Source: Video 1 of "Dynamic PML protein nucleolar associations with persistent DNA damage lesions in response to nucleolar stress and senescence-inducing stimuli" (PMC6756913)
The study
The authors treat human non-cancerous cells, mainly RPE-1 hTERT (telomerase-immortalised retinal pigment epithelium), with the topoisomerase II inhibitor doxorubicin at a senescence-inducing dose (0.75 µM), and use live and super-resolution microscopy to study how PML, the structural protein of PML nuclear bodies, relates to the nucleolus.

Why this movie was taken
By its label it belongs to live-cell structured illumination microscopy (SIM) of RPE-1 hTERT cells stably expressing EGFP-PML IV, imaged 24 or 48 h after doxorubicin addition, to show PML structures in three dimensions. This is unsure: the small, coarse frames look more like the paper's wide-field time-lapse of the same cell line in doxorubicin. Successive frames could therefore be depth, viewing angle or time. Single greyscale panel, presumably EGFP-PML IV (bright = PML); no nucleolar or DNA marker is evident. No clock or scale bar visible; frame interval and pixel size not given.

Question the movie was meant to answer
What shape and position do PML accumulations have in the nucleus, and do they differ from frame to frame?

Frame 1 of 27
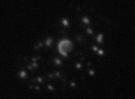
This is probably a single doxorubicin-treated RPE-1 nucleus, in which EGFP-PML IV occupies two kinds of structure: more than twenty compact foci and one much larger curved shell. PML normally self-assembles through its RBCC motif, and SUMO modification helps it recruit partners such as SP100 and DAXX. The resulting nuclear bodies lie in the nucleoplasm, mostly outside nucleoli, and the scattered foci fit that form. Doxorubicin traps topoisomerase II on DNA, causing breaks and disturbing ribosomal RNA synthesis. In other work, such nucleolar stress brings PML onto the nucleolar surface as caps, bowls or closed shells.

The large structure fits this stressed state: PML forms a thick arc around about two-thirds of a rounded core, leaving the rim weak or open on one side. The weaker signal inside could be the curved wall of a bowl above or below focus, or PML within the core. The core is probably nucleolar material, but without a nucleolar marker an enlarged hollow PML body remains possible. Most foci stand apart from the shell, so only part of the PML pool has taken this form. The following frames should test whether the gap is a real opening, whether by depth, angle or time.

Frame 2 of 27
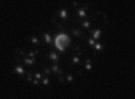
The PML shell keeps its form while the whole nucleus shifts: the shell and nearly all foci move together, so this is mostly nuclear or cell movement, or stage drift. The thick arc and its weak side keep the same orientation, and the interior stays moderately filled, which makes a lasting asymmetry in PML coverage more likely than chance focus, as expected of a bowl or cap. Shell assemblies of this kind are probably stable scaffolds, held by PML self-association.

On top of the common shift, individual foci move slightly differently. Those beyond the shell at the upper nuclear edge travel further than it does, and two weak foci at the opposite end now lie almost end to end as a short bar. Such uneven jostling fits time passing, with chromatin-confined bodies diffusing and the nucleus deforming, better than a rigid turn in viewing angle. The bar could be contact, early fusion or overlap in depth. No focus has visibly joined the shell.

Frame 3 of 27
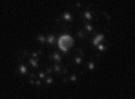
The nucleus is still carrying its PML structures along together, and may also be deforming slightly. Beyond the shared shift, foci along the upper edge move toward the shell while those at the opposite edge barely approach it, but the typical change in distance from the shell is only about 2%, so local reshaping of the nucleus or chromatin, slight tilt and ordinary jostling all fit. One focus left of the shell moves about twice as far as its neighbours, so some PML bodies have their own motion.

The elongated body on the right now meets the round focus below it end to end, forming one rod, while the bright focus beside them stays distinct. PML bodies can fuse when they touch, but contact or overlap in depth would look the same here; only lasting union would show fusion. The earlier lower-left bar stays paired as it turns, making chance overlap less likely.

The shell keeps its thick arc, weak side and filled interior, with no focus visibly joining it. The change around it is too small to say how well the PML scaffold resists deformation.

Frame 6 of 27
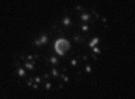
PML bodies keep jostling independently inside a drifting nucleus, most likely diffusing within small chromatin-bounded spaces. The focus nearest the shell on its left moves away from it, step by step, until it nearly touches its outer neighbour, while a focus at the lower edge moves inward ahead of the common drift. The upper-right foci no longer approach the shell, so the nuclear reshaping I suggested earlier was probably mostly individual motion or slight tilt.

The paired bodies on the right stay joined while tilting back and forth, which favours real attachment over chance overlap. Yet they still form a two-lobed rod rather than a rounded body, and so does the lower-left pair. This suggests docking or slow fusion, as expected if crosslinked PML resists flowing together.

The PML shell keeps its size, thick arc and weak side, with no focus visibly joining it. Its crisper rim coincides with sharper focus, so it need not mean more PML.

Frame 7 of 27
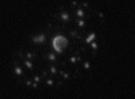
The nucleus is turning slightly as it drifts. Foci farthest from its lower-left end travel most, and the upper ones also move more to the left, matching an in-plane turn of a few degrees. This accounts better for the extra travel of the upper foci here than the individual motion or tilt I favoured at frame 6. Cytoskeletal pulling on the nuclear envelope could turn it, but rotation of the whole cell would look the same.

Some PML bodies still depart from this shared movement. One lower-edge focus moves right while its neighbours move left, and the lower-left pair turns against the nucleus as it shortens into an oval, consistent with closer packing or fusion, or with turning in depth. The two bodies left of the shell now form one blurred bar, so contact is possible but overlap is not excluded. The right-hand rod stays elongated.

The PML shell keeps its thick arc and weak side; the faint streak in its core has gone, probably a focus effect.

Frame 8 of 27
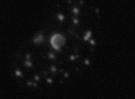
The nucleus continues to turn, now more clearly as a nearly rigid body, which supports the frame 7 reading. Its upper foci sweep left, those at the right edge rise, and the bright outer focus at lower left moves down, while the lower foci barely shift. Both directions of travel fit the same in-plane turn of about four degrees. That favours time over steps in depth or tilt, although nuclear and whole-cell rotation still look alike.

The joined PML bodies on the right turn further than the nucleus and bend into an offset, two-lobed form. I read the straighter rod at frame 7 as persistent elongation; this kink suggests two docked bodies that can pivot, not one fused body. Their bright neighbour stays separate. The lower-left oval remains compact, and a weak focus above it comes closer.

The PML shell is carried along with its arc and weak side intact, as expected of a scaffold anchored to something large, probably a nucleolus.

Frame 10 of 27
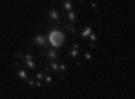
The PML shell's weak side begins to fill. At the previous view it carried about a third of the signal of the brightest rim; over these two frames this rises to a little under half and the outline becomes rounder, while the shell's width and total signal hardly change. PML already on the surface may be spreading into the gap, or the shell may be tilting; some bodies above it blur, and softer focus alone could also raise this fraction somewhat.

The nucleus keeps turning in the same direction, by roughly five to six degrees. Upper foci sweep left and right-hand foci rise while the lower-left ones move right or down, so the turn is sustained and probably driven by force on the nucleus or movement of the whole cell.

Within it, PML bodies still move separately. The right-hand rod swings about twenty degrees against the nuclear turn and straightens, so it is not rigidly fixed to chromatin; the kink I used at frame 8 as evidence for docking was transient, leaving fusion open. A faint body leaves its brighter neighbour below the shell's right side, as small bodies can do when less confined. One lower-edge focus seems to jump inward and merge with a faint one, though fading and refocusing could look alike. The blurred left-hand body draws nearer without joining the shell.

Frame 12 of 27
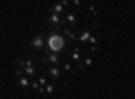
PML bodies now differ clearly in mobility. The bright uppermost focus moves sideways across both frames by well over half a shell diameter, ending almost above its neighbour, which barely shifts relative to the shell. Below the shell, the right-hand member of a close pair moves steadily away. These paths exceed the shared motion and keep their direction, so weaker tethering or shifting chromatin is likelier than focus flicker, though two steps cannot establish directed transport.

The nucleus probably turns only about three more degrees. Upper and lower foci also spread from the shell, suggesting slight stretching or tilt.

The PML shell now shows a thin rim continuing around its weak side, with the thick arc unchanged and the weak side at about half the signal of the bright side. The view at frame 6 was as crisp, yet its weak side held only about a third, so better focus alone does not explain this rim: PML has probably spread around the core, or the shell has tilted to show more wall. I would therefore weaken the open-bowl reading toward a nearly closed, uneven shell. The right-hand rod bends again without separating, so attachment with flexibility looks recurrent. The left-hand body retreats, so its earlier approach was not a step toward joining.

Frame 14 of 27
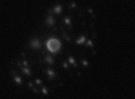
Some PML bodies wander back and forth, while the nucleus stops turning in its earlier direction. The two upper foci that had nearly aligned separate sharply, one going left, the other right, then partly return relative to the shell. This reversal weakens the persistent, possibly directed motion I considered at frame 12 and fits weakly tethered bodies moving with flexible chromatin. Most lower foci now swing left, suggesting a slight counter-turn of two to three degrees, though the upper foci do not follow it cleanly.

Below and right of the shell, a bright body and its lower-left neighbour move toward each other, almost halving their separation without touching. The right-hand rod stays joined and kinked, still not rounded.

The PML shell keeps its thick arc and thinner rim but is now about 4% narrower, and the two sides are slightly more alike. Nearby left-hand and upper foci blur, probably leaving the focal plane through tilt or their own vertical movement, so their dimming is not evidence of PML loss. Softer focus would widen the shell, so the slight narrowing more likely reflects compaction or a change of viewing angle. None visibly joins the shell.

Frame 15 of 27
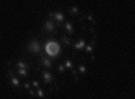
The nucleus is turning back the other way, which supports the slight counter-turn I suggested at frame 14. As the shell is carried along, upper PML bodies move right, lower ones left, and those on the right travel further down than those on the left. These displacements all fit one in-plane turn of about three to four degrees. Reversal suggests a rocking nucleus, probably from shifting cytoskeletal forces, though whole-cell turning remains possible.

Beyond this turn, several upper bodies move closer to the shell, the bright upper-left one most, consistent with flexible chromatin, slight compression or tilt. Below and right of the shell, the pair that had approached each other stays separate, so proximity alone did not lead to fusion. The right-hand rod kinks sharply but stays joined, again suggesting flexible attachment.

The PML shell keeps its thick arc, while its thinner side is clearly continuous here, favouring an uneven shell over an open bowl. Its faint central spot may be a focus effect, and no body visibly joins it.

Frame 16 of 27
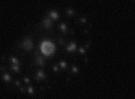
The nucleus keeps turning in the reversed direction while it drifts left. The PML bodies on its right side sink, those at lower left rise and the lower ones sweep left, together about five degrees beyond the shared shift. The counter-turn is therefore sustained, supporting a rocking nucleus or whole cell over random jitter of separate bodies. The shell lags slightly behind the bodies on either side of it, so the probable nucleolus may shift a little within the nucleus, though tilt could mimic this.

The PML shell keeps its diameter but its interior is now mottled and more evenly filled, with only a modestly brighter left rim. Several foci soften at the same time, so the focal plane is probably catching more of the shell's upper or lower wall; inward movement of PML is not needed. This fits a closed, uneven shell.

The right-hand rod looks more compact, with its kink partly filled, but blur prevents calling that fusion. The close pair below the shell moves together without touching.

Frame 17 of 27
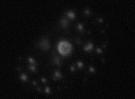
The nucleus shows no measurable biological change over this interval: every PML body and the shell move right together by a little more than one shell diameter, keeping their spacing and orientation. The counter-turn of about five degrees seen in the previous step is absent, and so is the usual jostling of individual bodies. A migrating cell would hardly move its nucleus this far without some relative motion of its PML bodies, so the field was probably recentred or the stage jumped, with little or no time passing. The stillness is therefore not evidence that the bodies became tethered or that the nuclear rocking stopped.

This weakens the shared left drift I attributed to the nucleus at frame 16, which may be partly stage movement; the turns and relative motions do not depend on it.

The PML shell keeps its brighter left rim and mottled interior, the right-hand rod stays compact, and the close pair below remains separate. The slightly more defined core is within focus flicker.

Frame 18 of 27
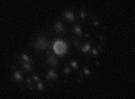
The nucleus resumes its counter-turn, supporting the frame 17 view that stillness did not mean tethering. Beyond a shared left shift, PML bodies on the right sink relative to the shell, those on the left mostly rise, and the lowest move left, giving about four degrees in the frame 16 direction. Several upper bodies and a lower-left one also draw closer to the shell, but lower-right bodies do not, so uneven nuclear or chromatin deformation, or tilt, is likelier than recruitment.

Within this turn, the close pair below the shell swings the opposite way and separates slightly, again showing local PML mobility without fusion. The right-hand rod looks shorter and rounder; fusion is possible, but turning end-on would look similar.

The PML shell now forms a continuous rim around a dimmer, smoother core, its weaker side reaching about two-thirds of the brighter one, and is about 3% narrower than one frame earlier. This supports a closed, uneven shell that is perhaps compacting slightly; the earlier mottling probably reflected focus. No body visibly joins it.

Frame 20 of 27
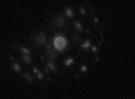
Two small PML bodies below the shell now meet. They close slightly at first, then sharply, until the former pair forms a two-lobed bar. The right-hand member moves left while its partner moves against the local sweep, so nuclear turning alone cannot bring them together. Docking is likely, since PML's self-associating RBCC motifs could hold touching bodies, but overlap in depth would look the same and the visible lobes argue against completed fusion.

The older right-hand rod reopens into a bent, elongated form. Its rounding at frame 18 was therefore probably orientation or blur, not fusion.

The nucleus keeps its counter-turn: right-hand bodies sink and left-hand ones rise relative to the shell. Lower bodies also draw strongly inward and most upper ones slightly so, suggesting continued nuclear shortening or tilt.

The PML shell keeps its continuous, uneven rim and dimmer core; the body above it blurs in place, most likely leaving focus, and none visibly joins the shell.

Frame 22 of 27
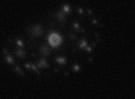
The nucleus keeps its counter-turn with little further deformation. Relative to the shell, right-hand PML bodies sink, left-hand ones rise, upper ones move right and lower ones left, all fitting about six degrees of turn over two frames. Most keep their distance from the shell, so the shortening suggested at frame 20 did not continue and may partly have been tilt.

The newly joined pair below the shell stays together while swinging far more than the nucleus, until it lies level. Persistent contact through such a swing strengthens docking over chance overlap; the pair is still elongated, so complete fusion is not shown. A lower-left pair instead swings against the nuclear turn, mostly in the second step, showing local freedom. The bright body beside the right-hand rod edges closer without merging.

The shell's core looks fuller and its rim less distinct, but all bodies first blur and then only some sharpen, so changing focal depth explains this better than PML entering the core.

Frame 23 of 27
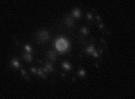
The nucleus keeps its counter-turn, averaging about two degrees, but unevenly. Beyond a shared jump down and right, several upper PML bodies slide right relative to the shell by angles of about three to six degrees, whereas bodies on the left and right mostly turn by only about one and the lower ones vary widely. The outermost upper-right body hardly joins in, so its neighbours crowd toward it. Slight shear from uneven cytoskeletal load on the nucleus could produce this, but tilt or the bodies' own jostling could give a difference this small.

The joined pair below the shell swings by roughly thirty degrees, well beyond the nuclear turn, and shortens into a compact oval. It has stayed together since frame 20, so attachment is now likely, with slow fusion possible; the earlier rounding of the right-hand rod, which later reversed, is reason for caution.

The PML shell nearly keeps its diameter and shows a continuous, patchy rim, now almost even all round. No body visibly joins it.

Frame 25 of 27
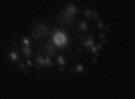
PML bodies regroup locally while the nucleus turns little. At lower left, a row of weak bodies splits in the first step: its outer member moves away from the shell and the others gather into a lumpy bar. Both changes persist, so local chromatin movement, with possible docking, is likelier than flicker.

Left-hand bodies still rise slightly relative to the shell, but the topmost moves left against the earlier counter-turn, so rigid rotation has weakened. In the second step upper bodies draw toward the shell and the topmost blurs, suggesting tilt or vertical movement.

The joined pair below the shell steepens by about thirty degrees and remains one compact oval. This strengthens lasting attachment, with slow fusion possible. The right-hand rod again looks elongated, against completed fusion there.

The PML shell briefly shows a complete rim around a distinctly dim core, then looks fuller at the same diameter as focus softens. That is the clearest support yet for a closed shell around PML-poor material, probably nucleolar. No body visibly joins it.

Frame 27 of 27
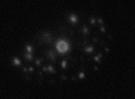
The PML shell ends as a complete, nearly even ring around a darker core, while surrounding bodies rearrange. It is about 3% narrower than two frames earlier and about 15% narrower than at the start, and its weaker side now carries nearly 90% of the signal of the brighter side. This strengthens the closed-shell reading over the open arc I first proposed, although a gap above or below this plane cannot be excluded. The shell's total signal has stayed within about a tenth of its average and no separate body visibly joins it, so PML has more likely spread around the core, or been turned into a different view, than been added. PML self-association probably maintains the scaffold around nucleolar material, but that identity remains unmarked.

The topmost and outermost left-hand bodies sharpen again, so their earlier blur was movement out of focus, not PML loss. The body on the shell's left flank stays blurred, so that part of the nucleus probably still lies out of focus. At lower left, a body leaves the lumpy bar by the first step and stays apart, so the docking I suggested at frame 25 was not lasting, at least for that member. The joined pair below the shell stays a single oval and moves steadily toward the shell without touching it, while several upper-right bodies move away. These opposed paths suggest uneven chromatin movement or tilt, not general recruitment. The right-hand rod rounds up again, but its earlier reversals argue against calling this fusion.

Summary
PML probably occupies one doxorubicin-treated nucleus in two forms: scattered nuclear bodies and one large shell, whose core is likely nucleolar but unmarked. In other work, doxorubicin brings PML onto nucleolar caps as bowls, which can become funnels or closed "balloons" [PMC11466457]. The frames read best as time, with an unknown interval.

At frames 1–8 PML forms a thick arc over half to two-thirds of the rim. From frame 9 its weak side fills: about a third of the bright side's signal at frame 7, half at frame 12, two-thirds at frame 18 and nearly 90% at frame 27. The shell also narrows by about 15%, mostly after frame 12, while the bodies' distances from it shrink by only about 5%. Its total signal stays within about a tenth of its average, so redistribution of PML, or a changed view, fits better than recruitment. No separate body visibly joins it.

The nucleus, or whole cell, turns about 15 degrees one way at frames 6–12, then about 27 degrees back, mostly by frame 23. Frame 17 shows only a displaced view of frame 16, probably a stage jump. PML bodies also move individually, as weakly tethered particles in moving chromatin would. Two bodies below the shell meet at frame 20 and form a lasting oval.

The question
The movie answers this partly. PML forms compact, round or elongated bodies spread through the nucleus and one large, hollow-looking shell among them. The shell does differ between frames: an uneven arc at frames 1 and 7, an uneven but closed-looking ring at frames 15–18, and a smaller, nearly even ring at frames 24 and 27. The bodies change spacing and pairing, most clearly below the shell between frames 18 and 20.

True three-dimensional shape is not shown. Independent, reversing movements argue against a depth series or rotating view, and a bowl turning end-on could resemble a closing shell. Contact with a nucleolus cannot be judged without a marker.

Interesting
1. The PML shell becomes more even and narrower (frames 7, 12, 18, 27). PML might be closing around, and compacting with, its core. In the study's two-marker movies (Supplementary Videos 3 and 5), PML beside a body of the second marker, presumably nucleolar, ends as a small round compartment holding some of that marker, so the final ring could be such a compartment or a balloon. Confidence is fairly high for the change, low for closure. Defocus would widen the shell, not narrow it, but a body on its left flank stays blurred from frame 14, so the nucleus may have rolled; filling had begun earlier, while that body was still mostly sharp. Time-lapse z-stacks with a nucleolar marker would separate these.

2. PML bodies differ in how they join. The pair below the shell stays together from frame 20 to 27, while the right-hand rod repeatedly bends and rounds without clear fusion. PML may dock like a gel or fuse slowly. Attachment is likely; fusion is uncertain. Photoconverting one partner would reveal mixing, and SUMO-site or RBCC mutants would test the bonds.

3. The nucleus turns and reverses. Cytoskeletal forces could drive this. Confidence is fairly high for turning, low for its cause and for any shear (frame 23). Imaging DNA and cell outline, with actin, myosin or microtubule inhibitors and untreated controls, would test it.

